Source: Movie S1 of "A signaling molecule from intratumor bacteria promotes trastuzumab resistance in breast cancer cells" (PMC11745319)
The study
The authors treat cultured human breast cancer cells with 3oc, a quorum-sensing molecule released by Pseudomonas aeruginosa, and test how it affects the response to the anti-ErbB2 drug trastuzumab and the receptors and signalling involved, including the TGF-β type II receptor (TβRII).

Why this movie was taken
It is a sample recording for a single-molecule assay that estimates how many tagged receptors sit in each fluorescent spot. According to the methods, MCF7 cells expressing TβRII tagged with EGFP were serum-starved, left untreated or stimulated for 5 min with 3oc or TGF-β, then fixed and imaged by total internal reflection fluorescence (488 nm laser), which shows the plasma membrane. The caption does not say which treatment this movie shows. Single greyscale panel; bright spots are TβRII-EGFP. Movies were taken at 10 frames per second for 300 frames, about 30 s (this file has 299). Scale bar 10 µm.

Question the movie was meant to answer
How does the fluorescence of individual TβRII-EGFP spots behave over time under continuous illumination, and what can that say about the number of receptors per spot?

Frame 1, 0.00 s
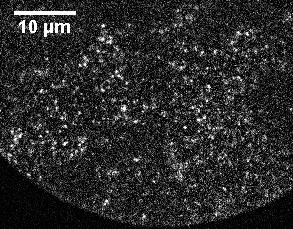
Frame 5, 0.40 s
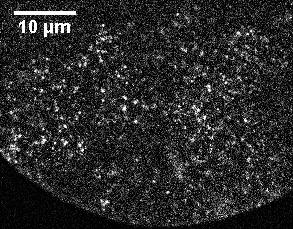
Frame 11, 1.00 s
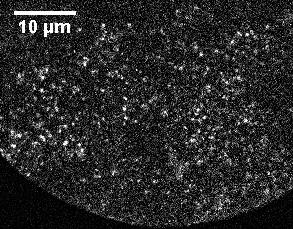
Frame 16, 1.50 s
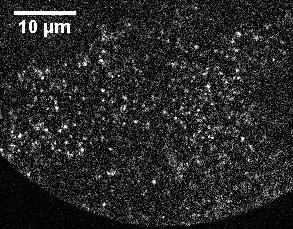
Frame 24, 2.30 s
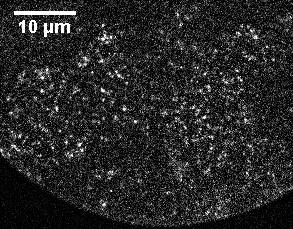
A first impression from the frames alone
Spot loss follows one exponential with no starting lag, as expected if most detectable spots hold one working EGFP. The spot losses in the notes (10% at 2.3 s, 22% at 5.9 s, 37% at 11.0 s, 50% at 14.8 s, 64% at 22.4 s, 75% at 29.8 s) all give nearly the same rate, about 0.042-0.047 per s, a half-time near 15 s. If every spot held two equal, independently bleaching tags and stayed detectable until the second was lost, the curve would start with a shoulder. Scaled to 50% at 14.8 s, that model predicts only about 3% lost at 2.3 s and 15% at 5.9 s. The observed early loss is faster, which favours mostly single working tags per detected spot. The alternatives are that losing one of two tags already drops a spot below detection, that early dark-state entry fills in the shoulder, or that uneven excitation hides it. This is a population clue to stoichiometry that does not need step counting. It concerns visible tags only, since untagged receptors are dark, and it says nothing about treatment.

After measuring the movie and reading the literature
Lag-free spot fading cannot count receptors per spot
In this one recording the number of glowing receptor spots falls without a detectable starting lag, but simulated dim spots carrying two fluorescent tags fade the same way in the same counting procedure, so the curve by itself does not show that most spots hold one tag.

The decisive test is missing: no monomer or tandem-dimer EGFP control, no second movie and no supplement could be examined. What follows concerns one field of one fixed MCF7 cell of unstated treatment.

TβRII-EGFP spots fade over 30 s. The reader saw the spot count fall along one exponential from the start and argued that two tags per spot would cause a lag. The numbers are largely there: at one detection level I find 9, 18, 38, 49, 64 and 77% lost and no significant lag (Weibull exponent 1.11, interval 0.93-1.32). A weak lag remains possible, since all five thresholds give values slightly above 1. Drift and repeated frames are not the cause. "One exponential" is too strong: the rate rises from 0.024 to 0.069 per s with threshold. Nor is the count a survival curve. Of 306 starting spots 60% are detected at 2.3 s, while the count has fallen by 9%. Much of that turnover can be noise at the threshold: simulations without blinking redetect 46-67% of missing spots, the movie 64%.

Does the missing lag mean single tags? In 48 of 48 simulated movies of dim two-tag spots, the exponent stayed under the movie's upper bound, and in 37 of 48 at or under its value. One non-blinking two-tag model reproduces the count curve closely. The test can see a lag: bright sparse two-tag spots gave 1.45. Bright crowded ones also did (1.29), so my claim holds only if one tag lies near the detection limit, which I infer and cannot measure here. The curve alone therefore does not decide.

Other measurements lean the reader's way. Last-detection times and redetection match a one-tag model, while two-tag models tuned to the counts persist or return too much. Last-detection times show no lag either. Of 207 isolated sites 57% drop once and 29% more than once; non-blinking two-tag simulations give 53-54% multi-step, one-tag ones 19-26%, blinking two-tag ones 26-32%. Against all blinking models, only 8% of real traces return, versus 20-29%. Joint fits are poor (154 and 174). Mostly single tags with some doubles is my preferred reading (about 65%), but not because of the missing lag.

The paper already reports mostly one-step spots in resting cells, about 72%, and more two-step spots after 3oc or TGF-β. I saw no population decay curve in the parts opened; SI Fig. S8 was unavailable. Early-bleaching and threshold bias in step counting is already described (PMC10875188). This is a caution about a shortcut, not new biology.

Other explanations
(1) Mostly one working tag per spot with some two-tag spots (the reader's conclusion): about 65% likely for this cell, but from persistence and steps, not from the missing lag. For: 57% of 207 sites show one step; last-detection and redetection match a one-tag model; non-blinking two-tag simulations gave 53-54% multi-step against 29% (78-83% against 47% in the bright half; 2 runs); counts plus persistence fit 154 versus 174. Against: one-tag simulations give only 19-26% (30-38%) multi-step, a little under the movie; blinking two-tag simulations (26-32%, 39-48%) match it; both joint fits are poor. (2) Mostly two tags with the lag hidden by the threshold, with or without blinking: about 15%. For: best counts-only fit, matching count curve. Against: spots persist or redetect too much. (3) Early dark-state entry hides a lag: possible contributor (about 20%). A fast component exists but is small; only 8% of 207 traces show a return, while every blinking simulation gave 20-29%, so blinking is not established. (4) Uneven excitation: spot-signal decay 0.071/s left, 0.053 middle, 0.054 right; a contributor, not sufficient alone. (5) Movie artefact (repeats, drift): argued against by a check.

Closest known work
Nearest opened: PMC11745319 (source), same receptor and assay, stoichiometry by step counting; differs in not using population loss. For the caution itself, PMC10875188 (opened at passages), FluoroTensor: more molecules bleach in the first frame than in any other and can be missed, and step thresholds miss weak emitters; differs in being about step detection, not a count curve. PMC8807474 (opened at passages): GABAB-EGFP, closely similar TIRF set-up, step counting with controls; other receptor. PMC10778740 (opened at passages): AT1R-EYFP in fixed HeLa cells, step counting; other receptor. PMC5027577 (opened at passages): single-EGFP bleaching time 4.41 s under its own excitation. PMC4051587 (opened at passages): long dark states and overcounting, on Dendra2. Abstract only: PMC5010387, PMC9858377, PMC9710618. A search for an earlier TβRII single-molecule dimerization paper found none in the open collection. Left as new: only the worked check that this particular count curve does not separate one tag from two at this brightness; a methods caution, not biology.

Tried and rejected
A two-tag shoulder curve fitted directly to counts was worse than one exponential at every threshold. This is evidence for the reader, but it assumes spots stay detectable on one tag; dim two-tag movies break that. Threshold-dependent rate as a sign of multi-tag spots: withdrawn, a one-tag simulation also decays faster at high threshold. Uncrowded trace simulations gave one-tag spots 0-4% two-step, which suggested many dimers; crowding raised it to 19-26%, so withdrawn. Redetection after a dark second as evidence of blinking: withdrawn, since non-blinking simulations give 46-67%. Brightness-quartile decay: not used, selection on first frames. Free dimer-fraction fits: 0.50-0.73 among the listed fits, unstable. The bright dense two-tag control showed a lag, so the claim is limited to dim tags.

